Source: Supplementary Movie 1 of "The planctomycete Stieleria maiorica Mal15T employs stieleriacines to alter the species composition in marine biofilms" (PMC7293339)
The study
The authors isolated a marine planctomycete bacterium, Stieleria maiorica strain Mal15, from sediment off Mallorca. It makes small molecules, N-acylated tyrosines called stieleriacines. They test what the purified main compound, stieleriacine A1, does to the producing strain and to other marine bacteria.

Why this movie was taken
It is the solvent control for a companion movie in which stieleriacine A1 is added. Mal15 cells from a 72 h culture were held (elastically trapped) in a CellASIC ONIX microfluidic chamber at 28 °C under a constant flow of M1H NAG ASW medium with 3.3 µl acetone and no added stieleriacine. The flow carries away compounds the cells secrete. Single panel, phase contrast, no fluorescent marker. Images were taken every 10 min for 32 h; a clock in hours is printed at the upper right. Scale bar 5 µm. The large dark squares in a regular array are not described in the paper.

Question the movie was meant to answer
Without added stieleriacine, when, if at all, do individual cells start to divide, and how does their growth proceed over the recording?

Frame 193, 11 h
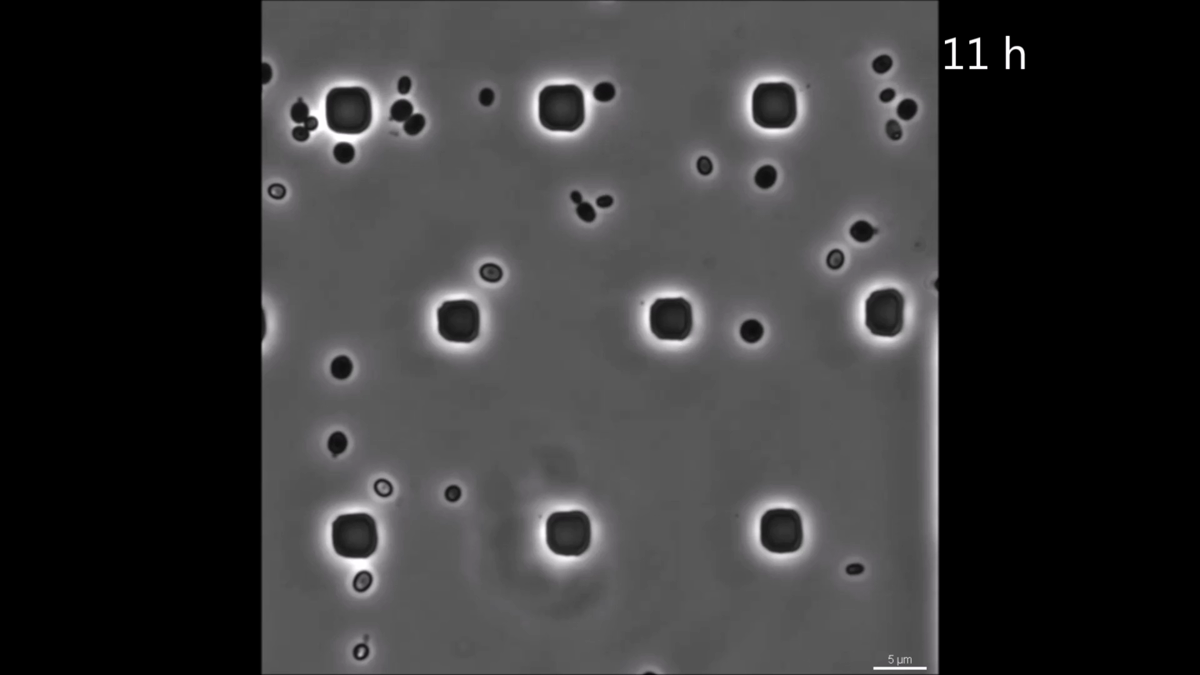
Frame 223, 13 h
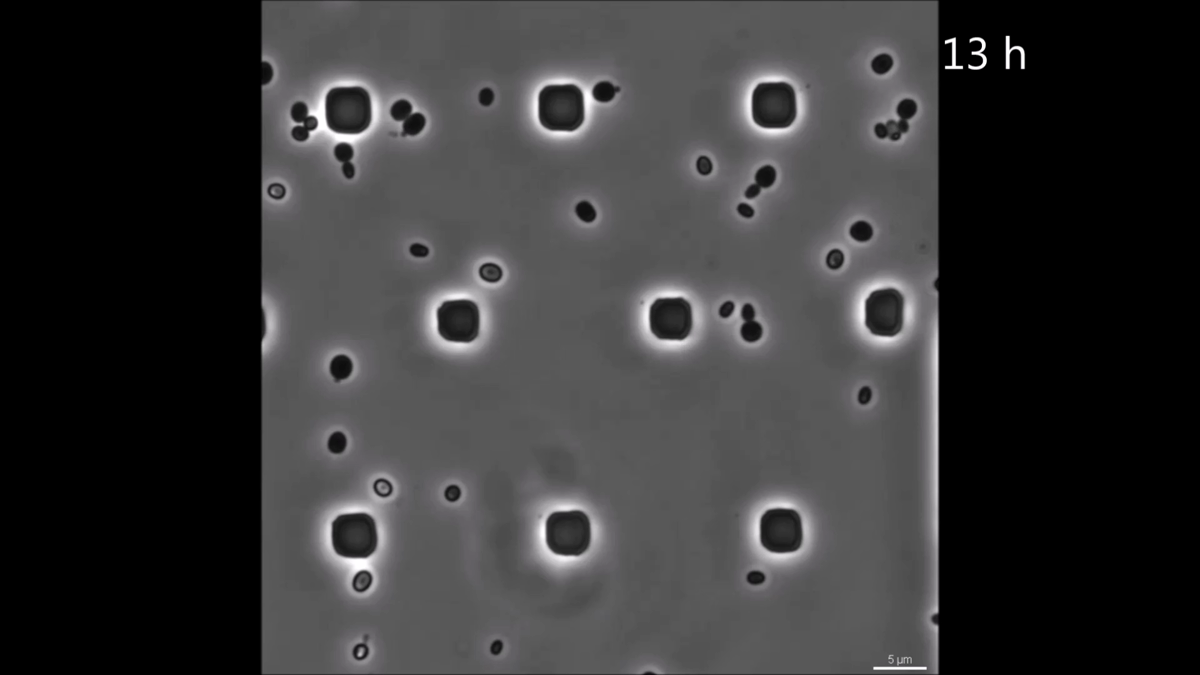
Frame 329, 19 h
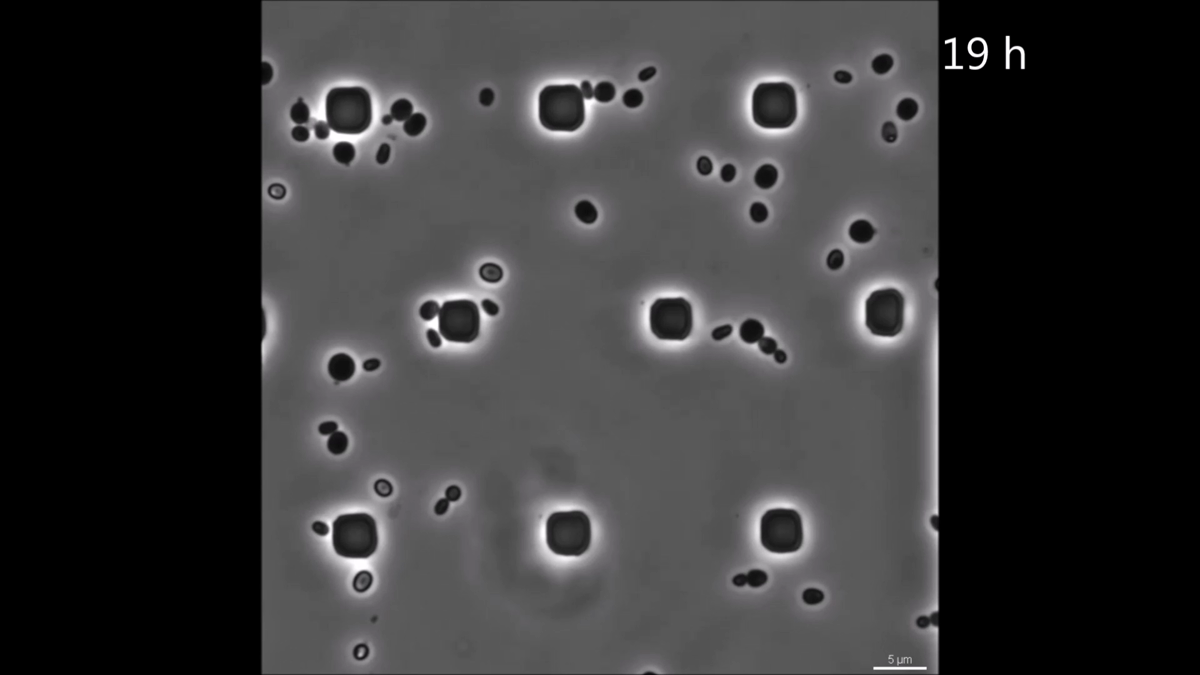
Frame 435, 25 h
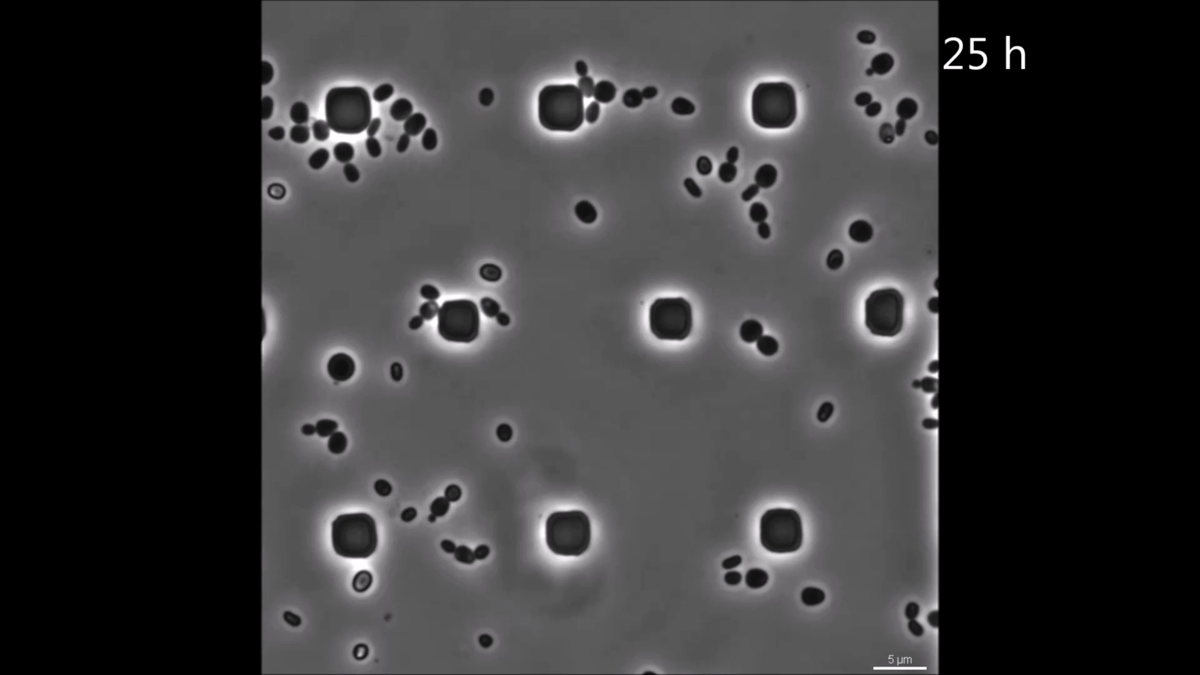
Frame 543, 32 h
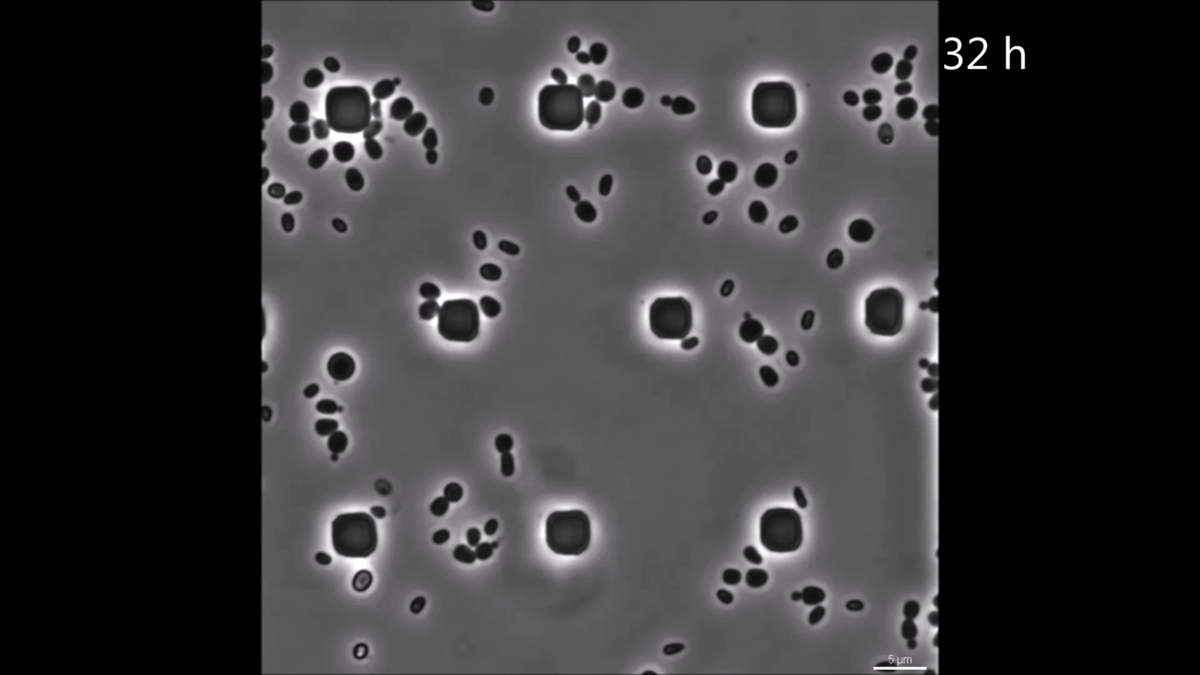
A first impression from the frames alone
A mother seems to stop budding once a daughter stays on her reproductive pole. Frames: this mother starts buds near frames 124, 202, 264, 329 and 403, about every 4 h. The last daughter is not lost: it stays against the same pole from about frame 434 and swells to near-adult size. I see no new bud on the mother in any later sampled frame (434 to 543, over 6 h), although a bud lasts about 1.5 h and sampling is under 1 h. The mother beside the middle pillar also keeps a daughter, but off her budding pole, and goes on budding. Inference: an occupied or unseparated pole may block the single reproductive site, either mechanically or because division was never completed. If so, daughter dispersal would be needed for the mother's fertility. This is an exception to the notes' claim that the same mothers keep budding to the end. Crowding could hide a small bud, and there is only one case.

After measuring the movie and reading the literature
One mother stopped budding; her daughter stayed nearby
One bacterial mother that had budded every 3.7 to 4.2 hours made no bud for the last 8 hours of the movie after a daughter failed to swim away; she had also almost stopped growing, and another mother budded into a similar narrow gap, so simple blocking of the budding site is unlikely to explain it.

The tests that would settle the cause, a membrane or DNA label and deliberate trapping or removal of daughters, cannot be run on these movies. What follows is one clear case and two looser ones.

Stieleria mothers sit still, bud from one pole and release a swimming daughter. The first reader noticed one mother, below the first pillar, that seemed to stop after a daughter stayed at that pole. The stop is real: at every 10 min time point her pole is visible, five buds appear at about frames 121, 197, 263, 329 and 396, and none in the remaining 8.2 h. Thirteen other mothers gave 58 intervals of 3.88 +/- 0.30 h, never above 5.1 h. However, one mother in Movie 2 paused 7.0 h and resumed, so a long pause is possible.

Simple blocking fits poorly. The daughter visibly separates at 433-439 and the gap widens to almost 10 pixels. Another mother, with a cell 5-6 pixels off her pole, budded twice into that gap. And the target almost stopped growing. Mothers shrink by about a fifth while budding and regrow, a saw-tooth already described in Planctopirus. The target regrew at 26-33 px2/h in three cycles, 14.5 in the fourth, then about 5 after the last bud. A few other cycles were as slow over a short window and still led to a bud, so slow growth is associated, not proven to be the cause.

Of 30 budding mothers viewed in both movies, 3 showed no later bud for 8 h or more. Two followed a bud that was clearly not shed. In Movie 1, the bud at (342,366) collapsed to a stub and the mother swelled to 530 px2 without budding for 18 h. In Movie 2, a bud pinned by a docking cell stayed joined, and the mother slowly enlarged without a further bud for 15 h. So the reader's 'unseparated' alternative is plausible for these two, but the target visibly separated and did not enlarge. A Movie 2 mother whose bud ran into neighbours but was shed did bud again.

The paper reports mean cycle times and normal divisions only. Gemmata work describes repeated budding from one pole. My searches found no report of mothers ceasing after an unshed bud. The next step is to score every abnormal bud blind against the mother's next bud.

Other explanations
1. Long pause or spontaneous slowing, unrelated to the daughter (about 30%). For: the 7.0 h pause with recovery in Movie 2; lower slope already in the fourth cycle; still growing slowly at the end; one cell. Against: no other Movie 1 interval exceeds 5.1 h, and the slowing dates from the last bud.
2. Persisting cytoplasmic bridge, division never completed (about 15%). For: separation slightly late, daughter does not leave; the Movie 2 mother's bud looks joined for 15 h. Against: clear bright gap from 439, widening; a sub-resolution thread cannot be excluded and cannot be tested here.
3. Mechanical block by a cell at the pole (about 7% for this mother). For: timing. Against: the mother at (755,577) has a cell 5-6 px off her budding pole from frame 415 and buds into that gap at 448 and again at 514, deflecting the bud. The target's gap is as wide by 466 and widens. In Movie 2 a mother near (838,55) whose bud ran into neighbours at 415-439 also budded again at about 481. These are 2 counter-cases.
4. Bud hidden by crowding, focus or repeated frames (<3%): every time point viewed.

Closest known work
Nearest opened: PMC2656463 (passages), Gemmata obscuriglobus: mothers bud repeatedly from the same reproductive pole after a 2-4 h lag, with an open passage until separation. Same: one reused pole, repeated budding. Left as new: a mother that ceases for at least 8 h after repeated budding. PMC6952346 (opened, passages): Planctopirus limnophila mothers grow, bud at peak size and then shrink, so the saw-tooth area is already known; under the drug A22 cells grow but do not divide. Left as new: growth without budding after an unshed bud in untreated or stieleriacine-treated cells (2 mothers). PMC7293339 (source, opened): mean cycle only. PMC5607218 (abstract only): Caulobacter delta-ftsE cells stay chained by thin connections. PMC6650430 (abstract only): late chromosome transfer into the Hyphomonas bud. Searches in checks found no report of planctomycete mothers ceasing to bud after an unshed bud; they cover open titles and abstracts only.

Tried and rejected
Hidden late bud: rejected by all-time-point crops. Simple pole blocking: contradicted by the mother at (755,577). Local starvation: neighbours keep budding. Movie-wide stop: other mothers' intervals stay near 3.9 h, although their regrowth slopes often decline with time. Plain contact with off-pole cells: many mothers in both movies keep budding. Cells never seen to bud (Movie 2 (770,52), (275,57); Movie 1 (452,492)) were not counted as stoppers. My own earlier wording that each stopper followed an unshed bud and stopped for good is withdrawn: 2 of 3, and only to the end of recording. An early area script used a wrong centre and was discarded; spikes in area traces are merged cells. Not run: blind scoring of every abnormal bud and the mother's next bud.

